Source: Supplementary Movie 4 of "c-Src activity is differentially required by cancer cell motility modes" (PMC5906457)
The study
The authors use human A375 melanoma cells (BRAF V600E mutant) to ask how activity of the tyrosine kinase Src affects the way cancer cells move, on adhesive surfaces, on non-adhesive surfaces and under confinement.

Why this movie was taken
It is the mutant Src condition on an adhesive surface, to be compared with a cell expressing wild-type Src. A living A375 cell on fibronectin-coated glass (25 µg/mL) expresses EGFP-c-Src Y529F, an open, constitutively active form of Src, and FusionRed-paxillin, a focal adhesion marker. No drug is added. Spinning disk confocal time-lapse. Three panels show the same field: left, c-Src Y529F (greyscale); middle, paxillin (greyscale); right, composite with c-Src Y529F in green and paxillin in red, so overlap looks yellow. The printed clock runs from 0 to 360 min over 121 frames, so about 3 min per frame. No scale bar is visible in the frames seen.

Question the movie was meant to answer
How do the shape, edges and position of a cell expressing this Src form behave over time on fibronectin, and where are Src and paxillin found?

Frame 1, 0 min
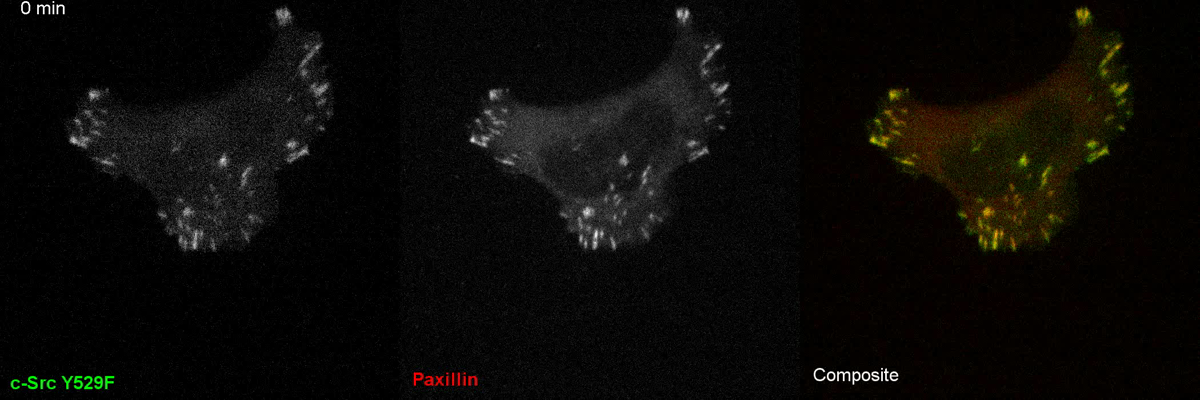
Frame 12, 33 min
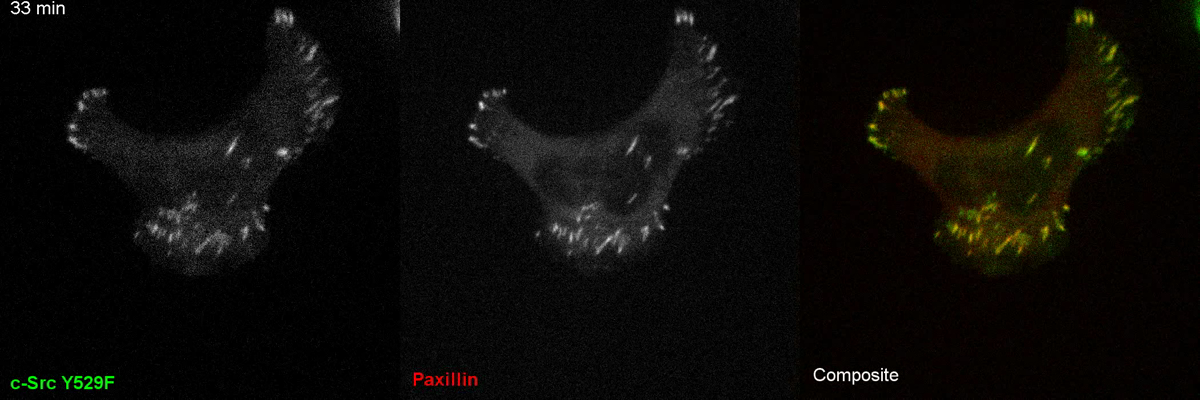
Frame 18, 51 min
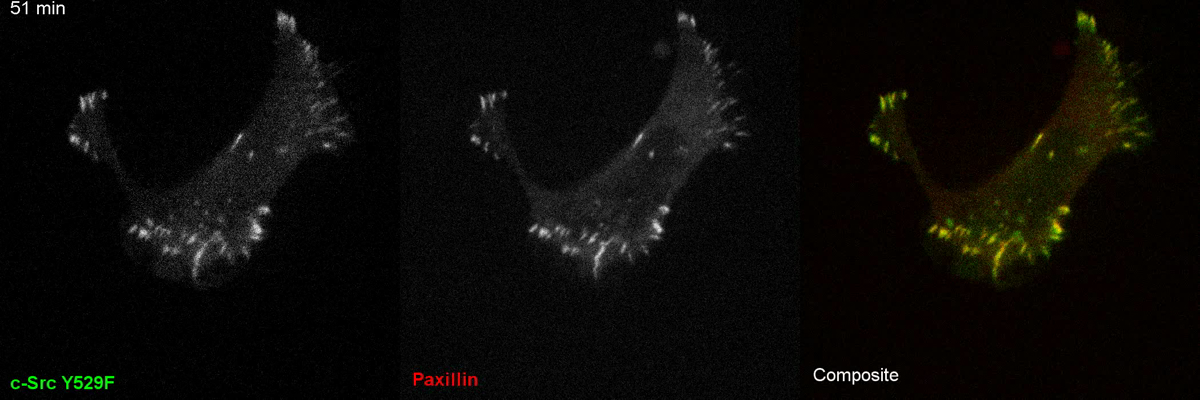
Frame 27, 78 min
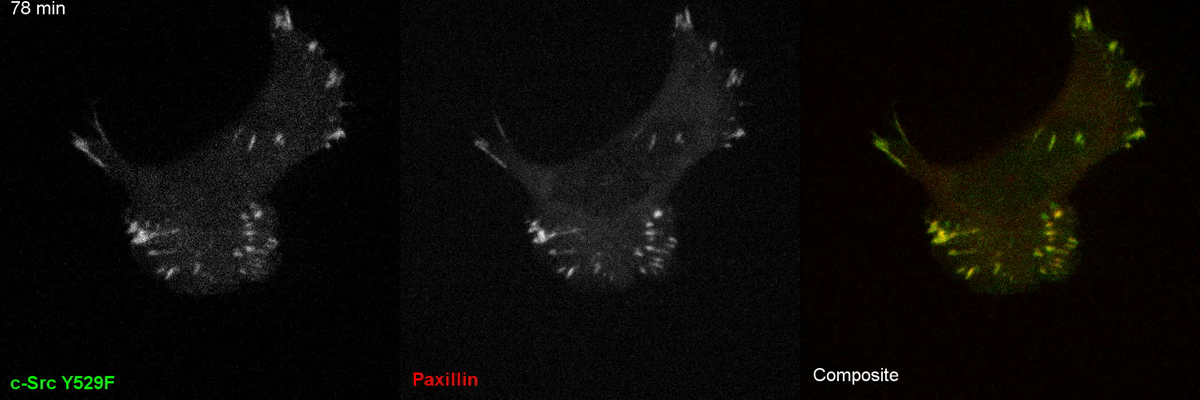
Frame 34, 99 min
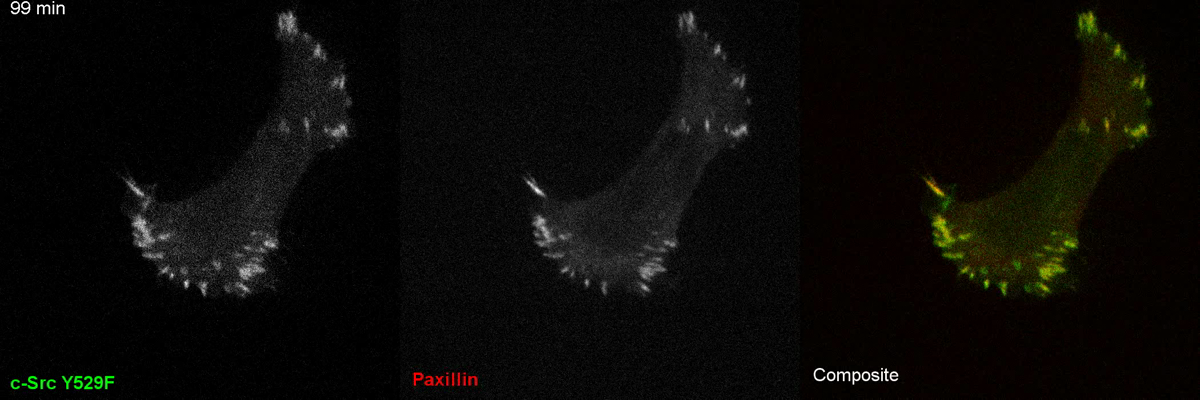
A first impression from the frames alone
Broad-lobe sheet reappears about every 9 min for six cycles, with the outward-facing lobe one frame ahead in two of them. Seen: the notes record a Src-labelled, adhesion-free margin on the broad lobe at 33, 42, 51, 60, 69 and 78 min. The contact-sheet frames at 33, 51, 60 and 78 min show it, and those at 30, 39, 72 and 81 min show a bare edge or spikes. The outward-facing lobe has sheets at 39 and 48 min, each 3 min before a broad-lobe sheet. The notes treated these as irregular bursts. Known: in other cells, actin and Rac networks can be excitable and give protrusion waves or cycles. Inference: there may be a cell-wide oscillator or alternating competition between lobes for Rac, actin or membrane tension. The spacing is irregular before 33 min and shifts at 84 min as the tail yields; later sheets at 225, 237 and 249 min are 12 min apart, so load or shape may set the interval. At three frames per cycle, faster cycles could alias to this interval.

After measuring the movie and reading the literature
Cancer cell edge pulses every third frame
In one melanoma cell carrying overactive Src, one lobe pushed out a thin sheet and pulled most of it back six times in a row, every third frame, before the rhythm loosened and faded; the cause and the true length of the cycle in minutes were not tested.

What is missing comes first: there is one cell in this condition, no Rac or tension reporter, and only three samples per cycle. Cause, mechanism and generality are therefore untested.

What is seen is clear. In 1 lobe of 1 cell, a thin adhesion-free sheet appears at frames 12, 15, 18, 21, 24 and 27: 6 of 6 at exact three-frame spacing. Each adds 1994-2656 px of new area, and 55-86% of that is lost by the next frame. Autocorrelation at three frames is 0.79, never reached in 5000 shuffles, and a scan corrected for window choice agrees strongly in one sector of eight and marginally in two. Stricter run-length tests are weaker: p 0.007-0.07 with a refractory gap, and 0.35 when the observed intervals are resampled. After frame 27 the intervals become 2, 4, 3, 4, and after frame 35 there is no convincing rhythm.

An artefact is unlikely. Background and the Src focus measure of the other lobe show no clear matching pattern, and the two lobes behave differently in the same frame. Some evidence does point the other way: paxillin sharpness varies with frame phase, and the file carries weak periodic compression noise.

Does the other lobe lead? In 6 of 9 of its peaks it is one frame ahead; in 3 of 9 it is not. Other lags fit equally well, and up to 19% of circular shifts match. A cell-wide oscillator is not shown.

The minutes are uncertain too. The printed clock gives 9 min, but Fig. 1d shows this cell with panels labelled 30 min apart that match frames about 15 apart, suggesting 2 min per frame and a 6-min interval. A faster cycle could also be aliased.

The simplest reading is repeated lamellipodial extension and failure. The paper's fixed Y529F cells have more Rac probe at their edges, but Rac was not measured here. The wild-type Src cell makes much smaller edge movements with no significant rhythm; one cell each cannot show that Src causes the difference. The rhythm fades as the tail detaches, a single coincidence.

The paper reports multiple lamellipodia and more protruding cells, not their timing. The nearest paper opened describes oscillating, out-of-phase lamellipodia in other melanoma lines on fibronectin; Rac/Rho oscillations at the leading edge are also described. What remains new is a descriptive case in one cell. Imaging several Y529F and wild-type cells every 5-10 s with a Rac reporter would decide it.

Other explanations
1. Cell-wide oscillator or competition between lobes, about 15%. For: 6 of 9 second-lobe peaks lead by one frame. Against: 3 of 9 do not; lag not unique; 5-19% of circular shifts do as well. Not shown.
2. Random bursts with a refractory gap, about 12%. For: run-length p 0.007-0.07, and 0.35 with resampled intervals. Against: shuffles and the window-corrected scan.
3. Imaging or compression artefact, about 3%. Against: background, tail focus and right-lobe Src focus show no clear third-frame pattern, and the upper-tip adhesion shifts under 0.5 px except at frames 28-29 (-2.1, -0.7 px); second-lobe or later sheets occur in all three frame phases (7 and 37, 14, 12), and lobes differ within a frame. For: paxillin sharpness does vary with frame phase, oppositely in the two lobes, and central Src intensity varies slightly; background noise has weak 12-, 6- and 3-frame components here and in S3.
4. Alias of a faster cycle: cannot be excluded; compatible with the best explanation and rival 1.

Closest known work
Nearest opened: PMC5436877 (passages): melanoma lines 1205Lu and SBcl2 on fibronectin-coated posts show persistent, random or oscillatory lamellipodia, with opposed lamellipodia out of phase. Same: melanoma, fibronectin, lamellipodial cycles. Differs: cell lines, topography, no Src mutant; periods not compared.
PMC7380942 (opened, passages): Rac1/RhoA oscillations at the leading edge drive protrusion-retraction cycles; model and experiments. Same: cyclic front. Differs: no Src mutant; period not compared.
Search abstracts only, not opened: PMC3914813 (lamellipodia repeatedly appear and retract), PMC2581916 (periodic contractions in late fibroblast spreading), PMC10724141 (Rac with protrusion, Rho with retraction), PMC8266394 (Src-family/Cas/BCAR3 and lamellipodia).
What is left as new: only a descriptive case, six evenly spaced sheets in one lobe of one A375 cell with active Src.

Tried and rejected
Adhesion brightness as a second readout: the paxillin signal varied with frame phase in opposite senses in the two lobes, and in the broad lobe fell one frame after sheets (r -0.75), but lag-3 autocorrelation was weak (p 0.024 and 0.06) and negative in the Src channel (-0.16, -0.33), and codec noise also varies, so it is not used. The first mask cut off the lower lobe in later frames and was replaced. A late 12-min rhythm was not supported. A lead of the second lobe was not established. Figure-to-frame matching was by eye.

